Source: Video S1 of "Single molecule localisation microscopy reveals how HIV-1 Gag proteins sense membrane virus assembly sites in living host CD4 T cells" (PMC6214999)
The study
The authors image the HIV-1 structural protein Gag, one molecule at a time, at the plasma membrane of living human CD4+ T cells (Jurkat line). Expressed alone, Gag can form virus-like particles. They compare wild-type Gag with mutants to study how particles form.

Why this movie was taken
It shows the motion data for wild-type Gag carrying the photoactivatable fluorescent protein mEOS2 inside Gag (between matrix and capsid). Live PALM in TIRF mode, 50 images per second at 37 °C; recordings last up to about 1,600 s per cell. The lines are reconstructed tracks of single membrane Gag molecules, not raw fluorescence. Track colours are not explained. Two panels show the same kind of square region, about 2 µm wide (axes presumably in µm): one shows individual tracks, the other their accumulation over time. The caption puts accumulation on the right, but the last frame suggests it is on the left. No clock is printed; playback speed is not stated.

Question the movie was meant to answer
How do single Gag molecules move at the membrane, and how are their tracks distributed in space and time?

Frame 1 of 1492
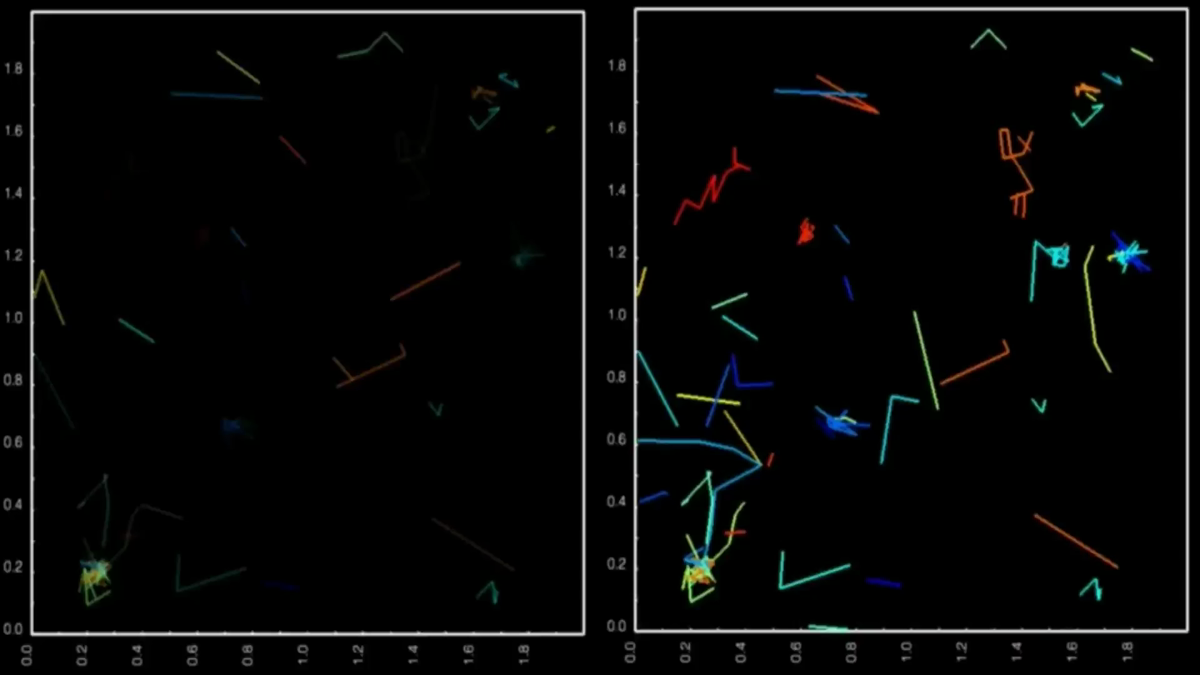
Gag is the polyprotein that builds the HIV-1 particle. It is made in the cytosol, and its myristoylated matrix domain anchors it to PI(4,5)P2 in the inner leaflet of the T cell's plasma membrane. There, capsid contacts and RNA bound by nucleocapsid knit Gag into a curved lattice that buds as a particle roughly 100 nm wide. Photoactivating a few mEOS2-tagged molecules at a time lets this experiment ask which Gag molecules roam the membrane, which are held, and whether the held ones share the same places.

The membrane already carries Gag in at least two motion states. Some molecules leave open tracks with steps of up to 0.2–0.3 µm. If each step spans one 20 ms image, the longest would mean roughly 0.5–1 µm²/s, but the authors' companion map of a patch of this membrane starts at only about 0.18 µm²/s (its scale stops at 0.25). These long steps are therefore probably the fast tail of freely diffusing monomers or small oligomers, or linking errors. Others stay within knots about 0.1 µm across, near the size of one budding site. The densest knot, in the lower left corner, has several longer tracks running into it, so it is probably a place where multiple Gag molecules are captured. A single stalled or blinking molecule could make the smaller knots, so confinement alone does not yet prove assembly. Only recurrent visits by new molecules would strengthen that reading.

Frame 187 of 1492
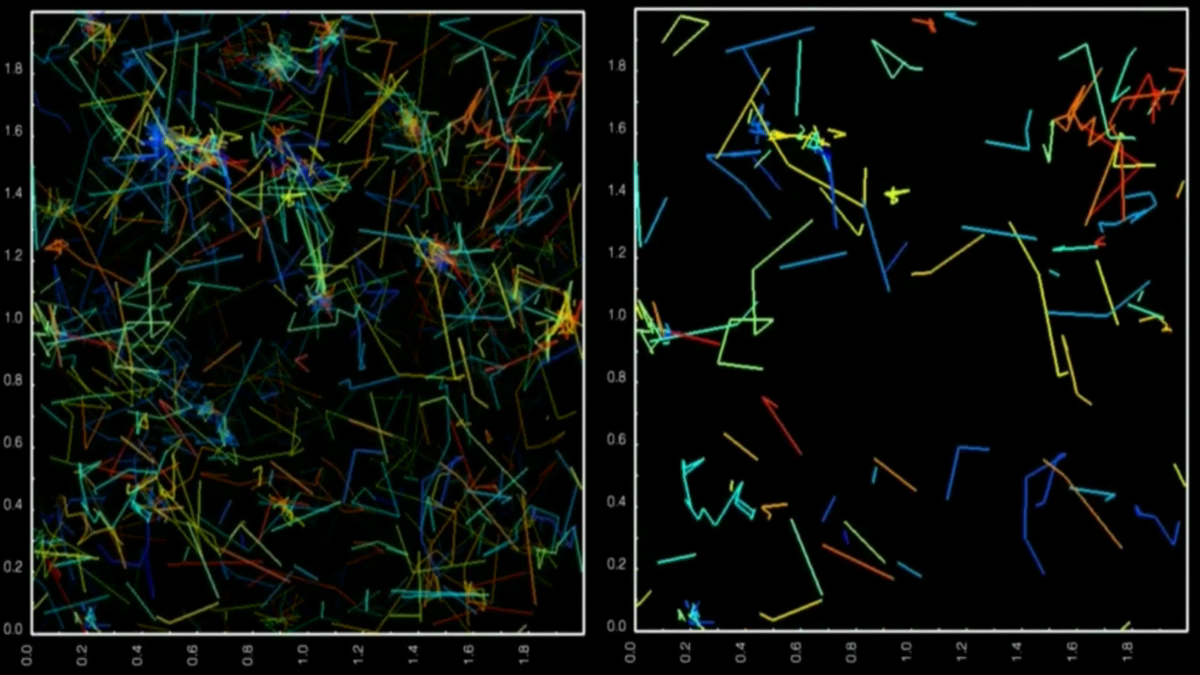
Some sites on the membrane now capture Gag repeatedly, which strengthens the assembly reading. Near the right-centre of the square, one confined track was followed by a dense cluster of many tracks, and confined tracks kept appearing there for much of the interval. New molecules joining a growing lattice would do this, although mEOS2 blinking can split one held molecule into several tracks.

Other sites are short-lived. The lower-left site went quiet early, while new clusters arose toward the upper left. Because older tracks fade in the accumulation panel, a lost site means no recent detections, through dissociation, bleaching, budding or movement out of the TIRF layer; these tracks cannot separate those causes.

Mobile Gag has meanwhile crossed most of the membrane, so it is probably a broadly distributed supply rather than one confined to the hot spots. Tracks going back and forth between neighbouring clusters 0.3–0.4 µm apart could be exchange, but linking errors between two blinking molecules would look the same.

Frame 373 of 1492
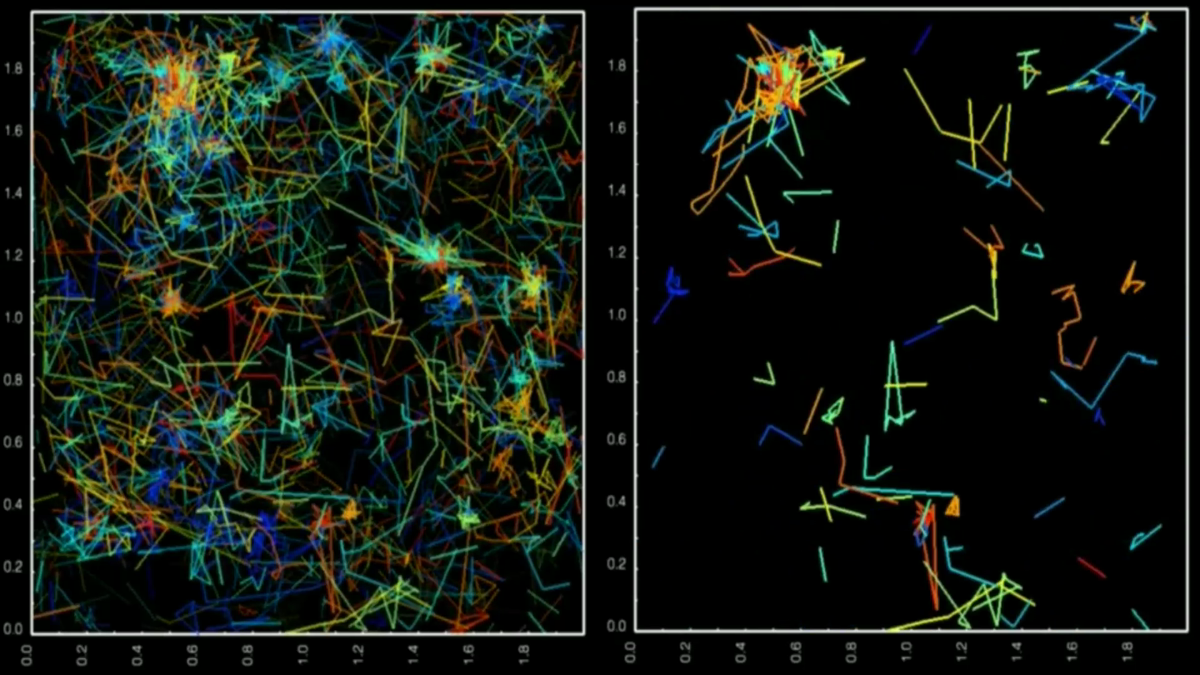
Gag capture now looks both recurrent and patchy. The site right of centre, nearly quiet when this interval began, took a dense new cluster of confined tracks from about frame 230 to 274, then a few further visits, before quietening. Return after a quiet gap fits a lattice that holds its place and recruits more Gag, though a blinking resident is not excluded. About 0.1 µm away, a second compact site appeared and gathered several tracks, so neighbouring sites can hold Gag separately.

The strongest burst came late, at the upper left. Loose tracks there gave way to a dense tangle 0.2–0.3 µm wide, broader than one budding particle. Gag is probably moving within a confining zone there, perhaps a lipid-rich patch or several small assemblies, rather than being locked in one lattice; mislinking among crowded emitters could also broaden it.

Mobile tracks now cover nearly the whole square, which supports a widely available supply of Gag alongside local trapping.

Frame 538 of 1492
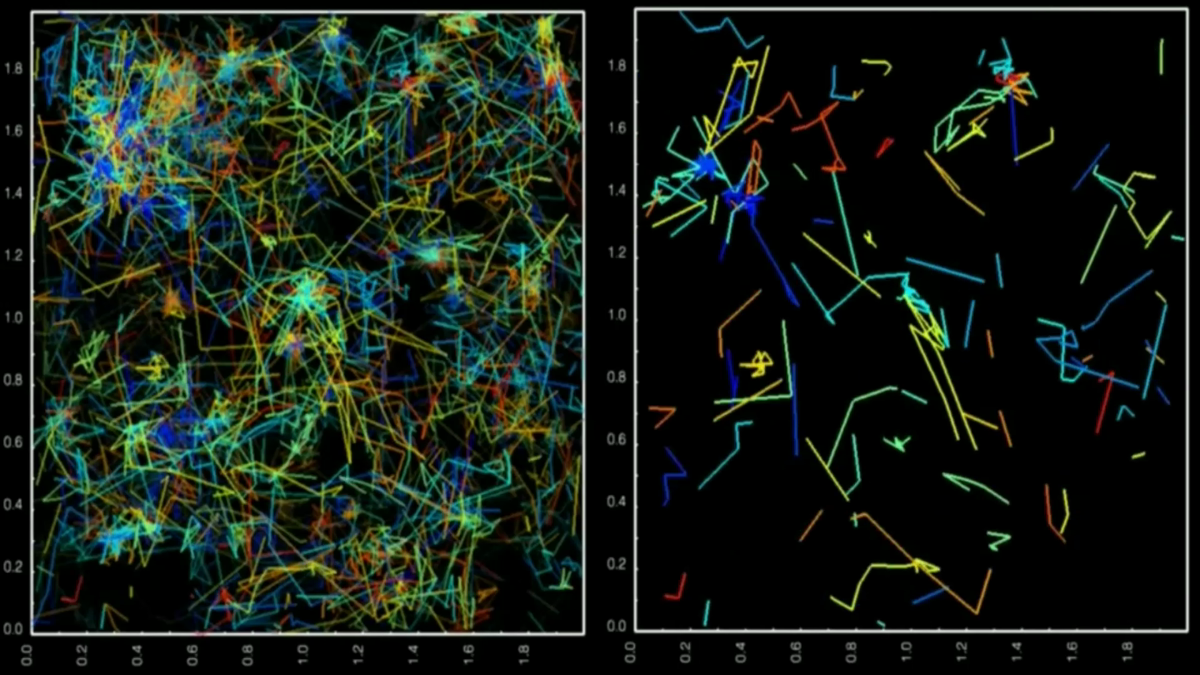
Gag's busiest capture area has shifted, which argues against a single fixed lattice there. After the upper-left tangle loosened, Gag clustered again about 0.2-0.3 µm further left, peaked as a second dense burst, then spread out. Two compact knots less than 0.2 µm apart now sit below it. Whole-cell or stage drift is unlikely to explain this, because the capture point near the centre moved the opposite way over the same stretch. Gag is probably visiting several neighbouring small assemblies in turn, or a confining membrane patch is itself moving; tracks alone cannot tell these apart.

Near the centre, Gag was first held at one compact spot, then late in the interval gathered into a new cluster about 0.2 µm away, with longer tracks reaching it. This fits capture from the mobile pool, though some long links may be mistaken. The right-centre site stayed mostly quiet, consistent with recruitment there having paused or its labelled Gag having bleached. Trapping therefore changes place while free Gag persists everywhere.

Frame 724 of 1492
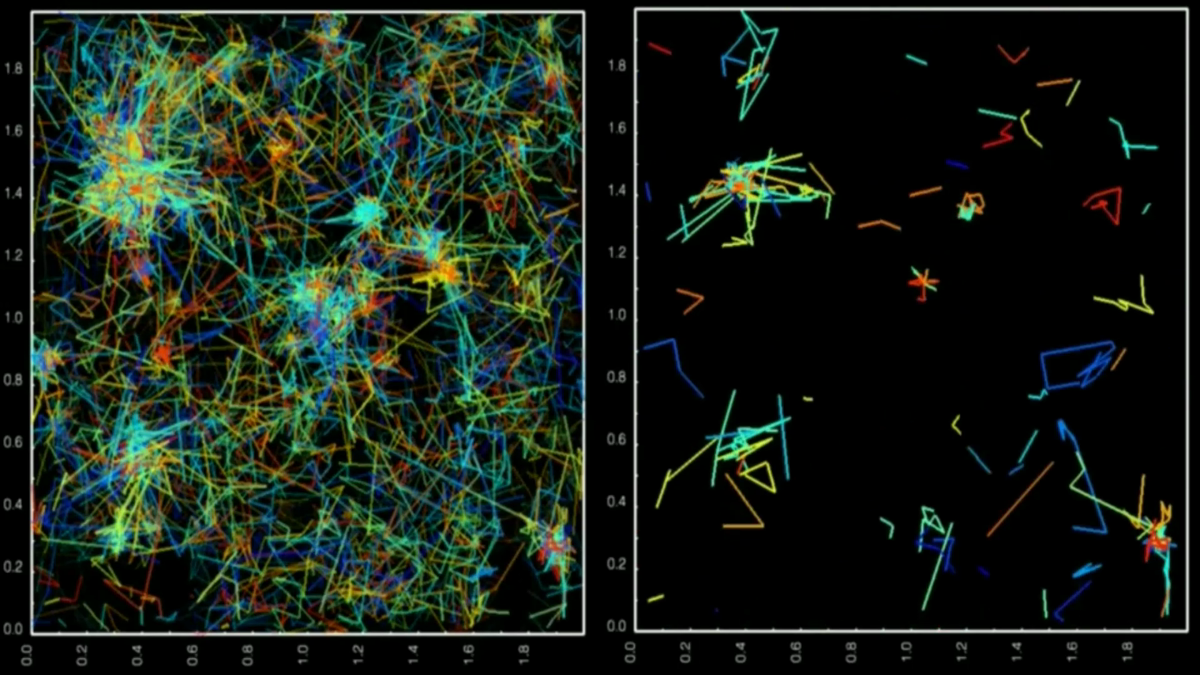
Gag capture is becoming more concentrated, with several trapping sites now active alongside the mobile pool. The upper-left area was the most persistent. Its focus jumped by up to 0.25–0.3 µm at first, then from about frame 650 held nearly the same place, with a dense core and longer tracks around it. That fits a growing assembly fed by nearby mobile Gag, so the earlier evidence against one fixed lattice applies less well to this later phase. A blinking cluster with mislinked neighbours could still look similar.

Right of centre, trapping resumed, shifted about 0.1 µm, then quietened, so the earlier pause was not the end of capture there. Gag then gathered at a new compact spot about 0.3 µm away, and late clusters arose at the lower left and lower-right edge. The centre was revisited at slightly different points. Separate nucleation events probably explain this better than one moving platform, but tracks alone do not show particle completion or release.

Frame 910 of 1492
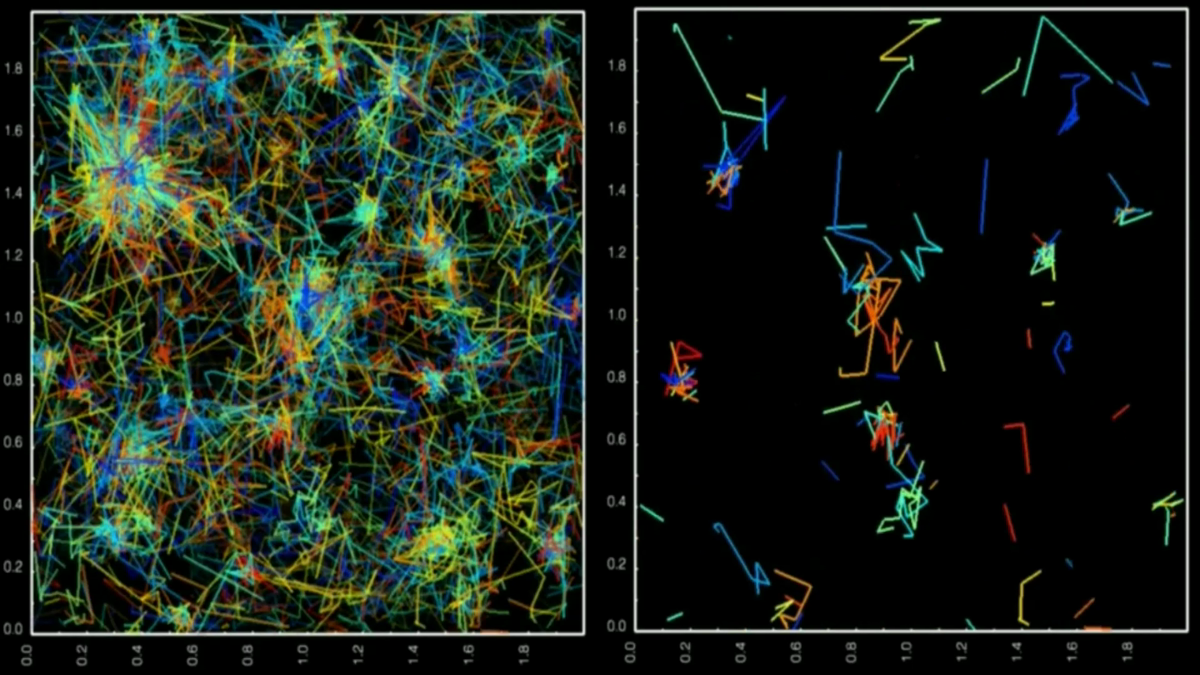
Gag has now split into one durable trap and many brief ones. The upper-left site kept capturing Gag within about 0.1 µm of one point, with dense bursts, a lull midway, then renewed capture that ended as a compact knot. Return to the same place after a lull supports a persisting assembly that recruits in pulses, though a held molecule that blinks could do the same. The spokes converging on it may be Gag arriving and leaving, but linking passers-by to a resident would also draw such a star.

Elsewhere, Gag clustered briefly at the top, lower right and right, and by the end at the left edge and below the centre, while the lower-left and lower-right-edge traps fell quiet. Many of these are probably small, unstable oligomers that stall before becoming particles. The central tracks shifted by up to 0.2 µm and loosened, more like a confining zone than one lattice, while the site right of centre was visited again. Mobile Gag still crosses the whole membrane, so supply does not appear exhausted.

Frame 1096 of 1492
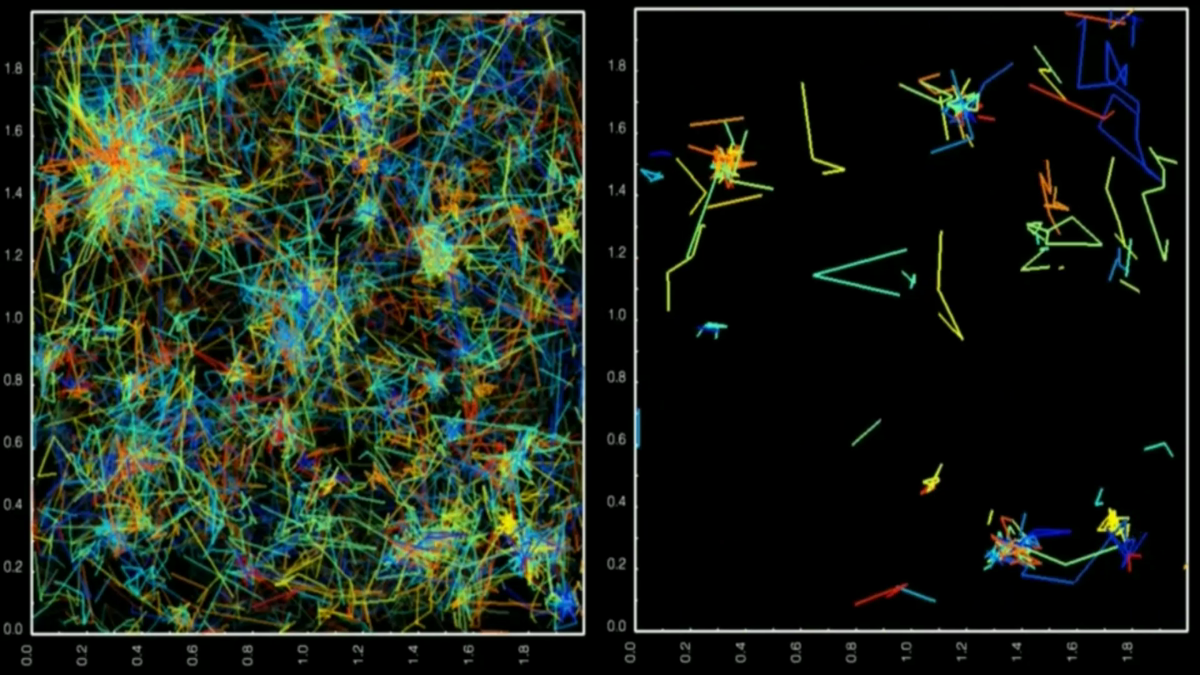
Gag's one durable trap has outlasted another generation of brief ones. The upper-left site was occupied throughout the interval, its focus staying within about 0.1 µm while different tracks came and went. This steadiness fits an anchored assembly that keeps exchanging or adding Gag better than it fits the drifting patch considered earlier, although repeated blinking of resident molecules remains possible.

The left-edge and below-centre traps, by contrast, dispersed early, and central Gag no longer formed a dense knot. Capture then flared successively at separate points in the lower right, ending with a dense cluster near an earlier hot spot and a looser pair 0.3–0.4 µm away. These jumps suggest separate, short-lived oligomers, perhaps on membrane that favours nucleation, rather than one growing lattice. The long links between them may be exchange or mislinking.

Right of centre, Gag returned intermittently to almost the same place, thickening its accumulated focus, while a new cluster arose toward the top. Mobile Gag still moves between all these sites.

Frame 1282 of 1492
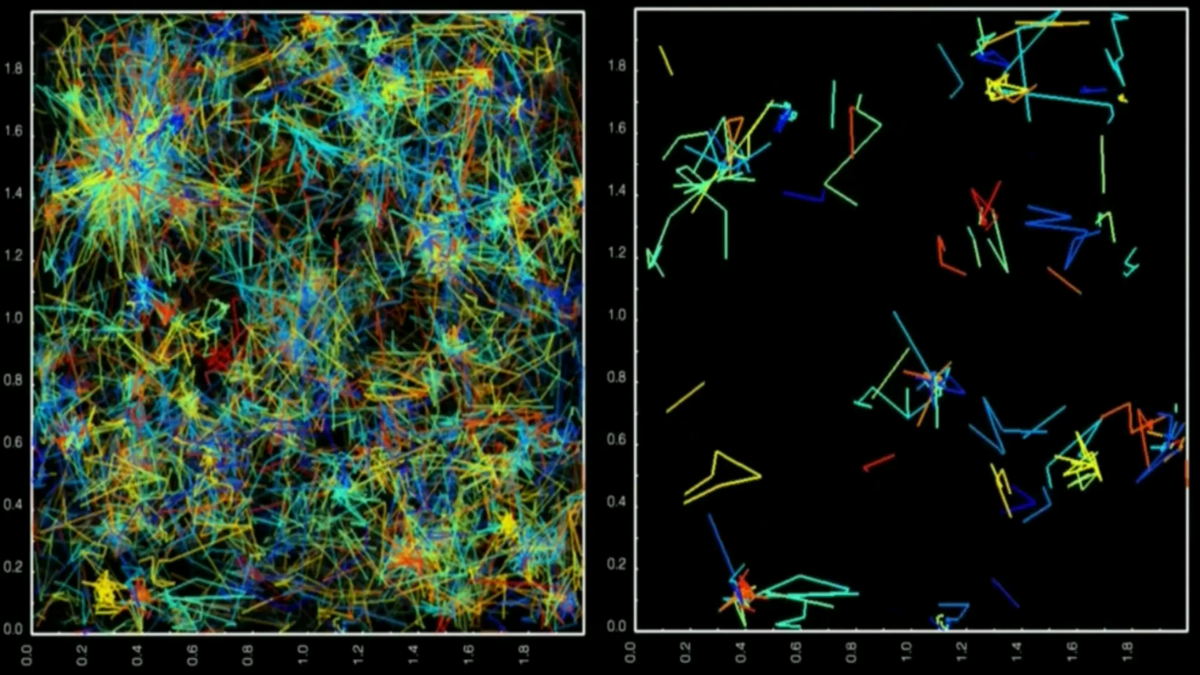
Gag's durable trap held on but loosened. The upper-left site caught tracks throughout, first as a dense knot, but by the end its tracks were more open, and a compact knot sat about 0.2 µm away. Gag may be held less tightly there, or capture may be passing to a neighbouring assembly. Budding or bleaching of the core could also thin the knot, and this site has recovered from a lull before.

Midway, Gag briefly clustered about 0.4 µm from the trap, joined to it by nearly straight links. Such repeated, parallel jumps look more like mislinking between two held emitters than true exchange.

The lower-right and top clusters dispersed, while Gag returned to the left edge and right of centre. New knots ended the interval below centre, at the lower left and toward the right edge, so nucleation probably remains widespread. Near the centre-left, some Gag wandered in short steps without forming a tight knot, perhaps as slower oligomers between the free and trapped states.

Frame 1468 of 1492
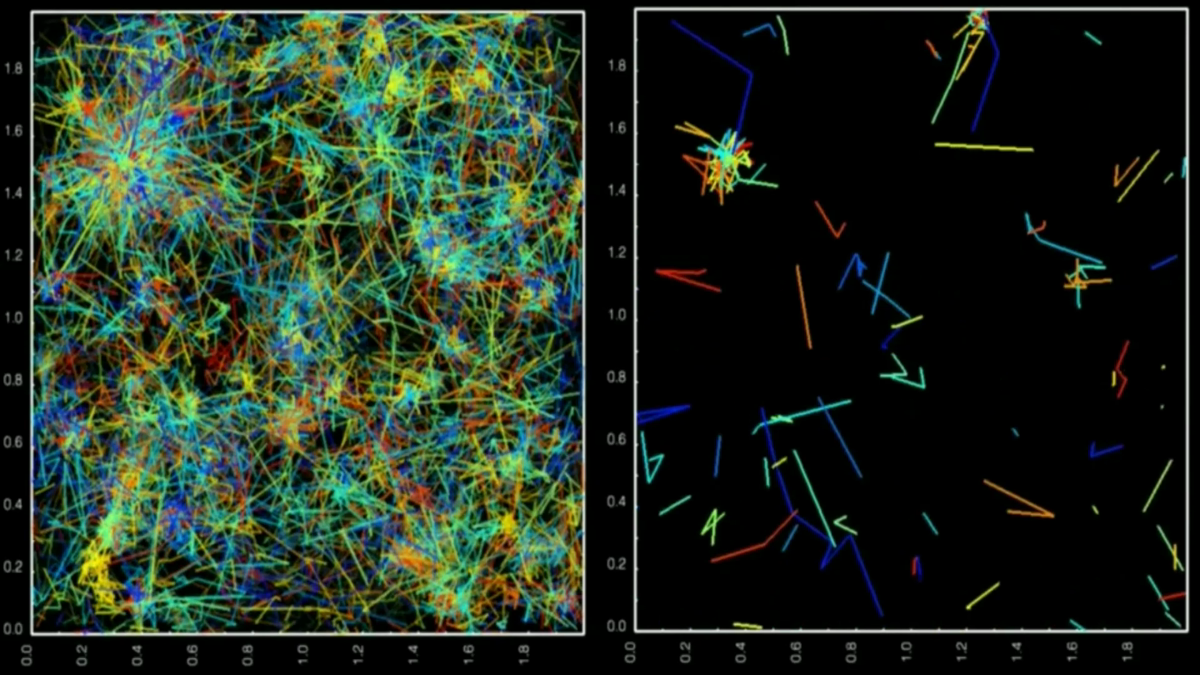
Gag's durable upper-left trap has thinned and refilled, in its longest gap since it settled. For about 100 frames its core held less than half its usual tracks, and briefly almost none while a compact knot formed about 0.2 µm away; tracks then returned and tightened at almost the original place. Detections elsewhere stayed steady, so a global fall in photoactivation or focus does not explain the gap, though local blinking might. Gag may rejoin an anchored lattice in pulses, but loss of the old assembly by release or breakdown, then fresh capture at the spot, fits too. In other cells, repeated particles from one site are rare (PMC2766258). The companion diffusivity map, which the authors label as assembly and release, suggests a real change: at the matching stage, if both movies span one recording, this site rises from near zero to about 0.1 µm²/s.

The other traps turned over faster. In the lower left, Gag formed a compact knot, disappeared from it, then reappeared at nearly the same spot before leaving again, while neighbouring clusters came and went. Two knots near the centre, about 0.3 µm apart, were also gone by the end. These are probably small oligomers that dissociate, bleach or move on.

Free Gag still crosses the membrane between them. The tracks themselves show neither completion nor release of a particle.

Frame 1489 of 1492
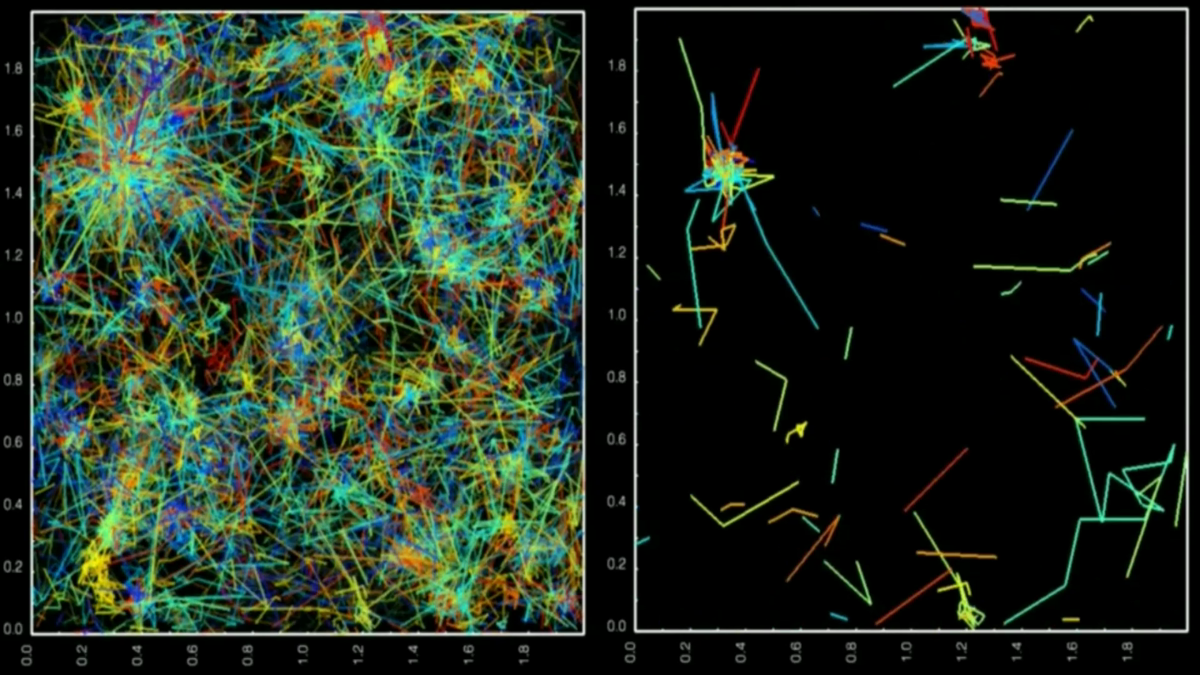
Gag shows its two main behaviours side by side as the movie ends. The upper-left trap keeps taking new tracks within about 0.05–0.1 µm of its former focus, and several longer tracks now reach its core. This fits an anchored assembly with access to mobile Gag, or renewed capture at an old site, although blinking residents and mislinked passers-by remain possible.

Toward the lower right, one track lengthens step by step in jumps of roughly 0.1–0.3 µm, turning back on itself and then heading away. This is probably a freely diffusing monomer or small oligomer roaming the membrane without being caught, if its links are correct. At the lower edge, a new compact knot forms just beyond the end of a longer track, which hints at capture but may involve different molecules. Gag also gathers again at the top, while the knot right of centre disappears.

